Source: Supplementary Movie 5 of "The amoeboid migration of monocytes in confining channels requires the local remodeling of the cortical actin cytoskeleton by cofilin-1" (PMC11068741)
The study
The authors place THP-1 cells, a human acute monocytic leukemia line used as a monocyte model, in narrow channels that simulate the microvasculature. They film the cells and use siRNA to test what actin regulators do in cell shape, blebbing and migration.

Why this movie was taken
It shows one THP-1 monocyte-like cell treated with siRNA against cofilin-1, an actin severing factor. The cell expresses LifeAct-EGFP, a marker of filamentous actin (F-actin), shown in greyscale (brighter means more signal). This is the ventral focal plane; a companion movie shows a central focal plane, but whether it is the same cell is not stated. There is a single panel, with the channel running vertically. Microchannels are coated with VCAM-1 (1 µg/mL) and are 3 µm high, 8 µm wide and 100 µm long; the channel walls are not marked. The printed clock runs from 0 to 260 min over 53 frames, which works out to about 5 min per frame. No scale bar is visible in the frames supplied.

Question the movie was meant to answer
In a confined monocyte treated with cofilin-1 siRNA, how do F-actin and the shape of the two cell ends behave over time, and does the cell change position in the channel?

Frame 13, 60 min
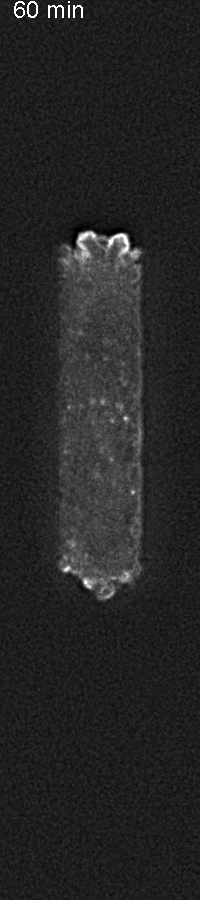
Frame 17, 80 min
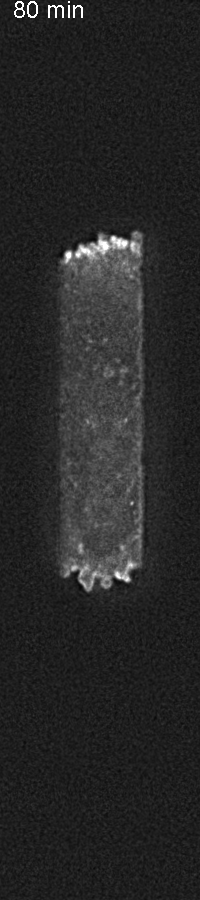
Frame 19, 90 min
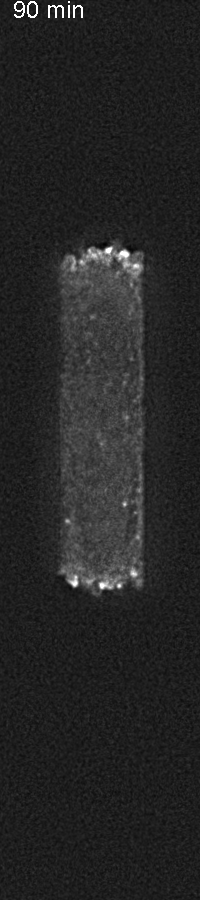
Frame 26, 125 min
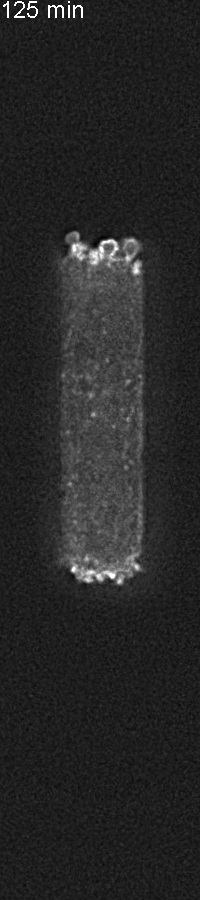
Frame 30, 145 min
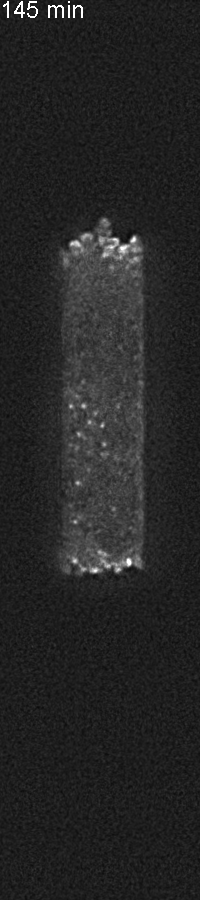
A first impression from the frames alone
Ventral F-actin puncta flicker at fixed sites while the cell slides over them; compression-triggered patches are an untested explanation. Seen: discrete LifeAct puncta vanish and return at the same spots over many 5 min frames. The notes find that recurring sites follow the small sideways image drift but barely shift along the channel, while both ends move past them. Known: podosomes and clathrin-associated actin patches both form puncta, and confined leukocytes can form WASp/Arp2/3-dependent actin patches where they are squeezed. Inference: besides VCAM-1 contacts, these may be actin patches pushing back against the 3 µm roof-floor squeeze, re-triggered by small high points on the floor. That would be a mechanical response, not an adhesion, and the notes do not consider it.

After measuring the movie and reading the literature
Actin dots re-light at fixed spots
In one squeezed monocyte-like cell, tiny actin dots on the underside switch off and on again at the same image positions over an hour or more while the cell creeps about 4 µm past them; what fixes the spots is untested, and two other cells did not clearly show it.

What could not be tested comes first: no movie omits VCAM-1, changes channel height, shows the roof, labels a second protein or sends a second cell over the same floor. The compression idea is neither supported nor excluded. Fixed-site relighting is clear in 1 cell and in 0 of 2 other LifeAct cells.

In that one cofilin-1 siRNA cell the observation holds. The cell creeps about 38 px, roughly 4 µm, in 260 min. Ventral LifeAct dots recur at zero along-channel displacement at all lags to 100 min (lag 20: 26 pairs against 5.5 expected, with 16 px of cell movement). Of all detections, 51% fall at sites lit in at least four frames, against 10% in shuffles and 28% if dots are assumed to ride with the cell. They follow the sideways drift of the walls, not the camera (78 against 11 pairs). Only 137 of 583 dots persist to the next frame, yet 58 of 146 sites relight after two dark frames, 40% against 16% nearby. The dots are absent from the central plane of the same cell.

Several measurements limit this. Nothing in the image fixes the along-channel axis, so floor anchoring is the simplest inference, not a direct reading. Dot number follows body brightness weakly (r=0.29), and frames 45 and 46 differ sharply, so some blinking may be focal or cell-wide. The myosin movie shows a weak zero-shift pattern a tenth as strong. In Movie 3 the excess is small and does not separate fixed from cell-riding dots; Movie 1 is too dim and fast.

Dots themselves are not special to the siRNA: they are present in 2 of 2 LifeAct cells not described as treated. In Movie 1 the dot-rich zone stays 244-303 px ahead of the rear while the rear moves 188 px. From that single movie I infer that the cell may set the zone while fixed sites set the positions.

Integrin-linked podosome-like or clathrin-linked sites are the ordinary candidates; the authors' view that these cells have few integrins counts against them. Load or floor roughness is possible because the floor is spun PDMS. Dots lie beside, not under, an unstained dim band.

The paper does not discuss the dots in the passages read or searched, in Figs 1-4 or in the legends file. The nearest opened paper describes a confinement-induced central actin network in neutrophils; the key 2022 paper was not available. I rate this a solid observation in one cell, a new case of a known kind, mechanism open.

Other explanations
1. Compression/topography-triggered patches (about 25% of the mechanism): for, 3 µm height and spun-PDMS floor. Not tested. Dots lie beside rather than under a dim band seen in both planes; the band is unstained and may not be the nucleus.
2. The cell's own anchored plaque with flickering actin (inside the 50%): not separable from a floor mark, since one cell covers each site.
3. Dots riding with the cell: rejected here (28% vs 51%), but not rejected in Movie 3, where cell-frame counts match or exceed lab-frame at lag 1 (58 vs 52) and late-half image correlation at lag 5 is 0.044 at cell motion vs 0.037 at zero.
4. Camera pattern: rejected (78 vs 11), though a weak fixed pattern appears in Movie 2.
5. Steady floor debris: unlikely (<3%), because sites go dark for many frames.
6. Focus or membrane-height changes making steady dots blink: about 10-15%; sites mostly blink separately, but r=0.29 with body brightness and the frame 45/46 change remain.
7. Chance recurrence: rejected.

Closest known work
Nearest opened: PMC12889812 (passages), confinement-induced central actin network in neutrophils through Cdc42/WASP. Same: leukocyte, confinement, mid-cell actin. Left as new: discrete dots relighting at fixed sites, in one cell.
Also opened: PMC9189428 (passages), monocyte podosome clusters with short lifetimes; unconfined, and fixed-site relighting not found in the passages.
Not opened, abstract excerpts only: PMC8719638 (neutrophil WASP and local actin at substrate-induced membrane dents; probably the closest in mechanism), PMC12307229 (compression-triggered central actin), PMC5511353 and PMC6148028 (clathrin plaques), PMC3206032 (adhesive ventral actin waves), PMC7140849 (model of curvature-sensitive actin, waves and podosomes).
PMC8751638 (Gaertner 2022, WASp mechanosensitive actin patches) was tried but is not in the open collection, so the key prior paper is unchecked.

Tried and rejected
Rejected for this cell: camera-fixed pattern, cell-riding dots, chance recurrence, wall-sharpness-driven counts. Did not support generality: Movie 3 pairs at lags 1-8 are 40-61 in the lab frame vs 27-36 expected, but image correlation peaks off zero at most lags and falls to background by lag 12; Movie 1 gives 0-1 lab-frame pairs and no zero-shift peak. The same image correlation finds the effect in Movie 5 (0.139 at lag 1, 0.08 at lag 8, far-offset SD about 0.005), but there is no positive control at Movie 1's noise and speed, so its null is uninformative. The myosin movie gives a weak zero-shift value of 0.013.

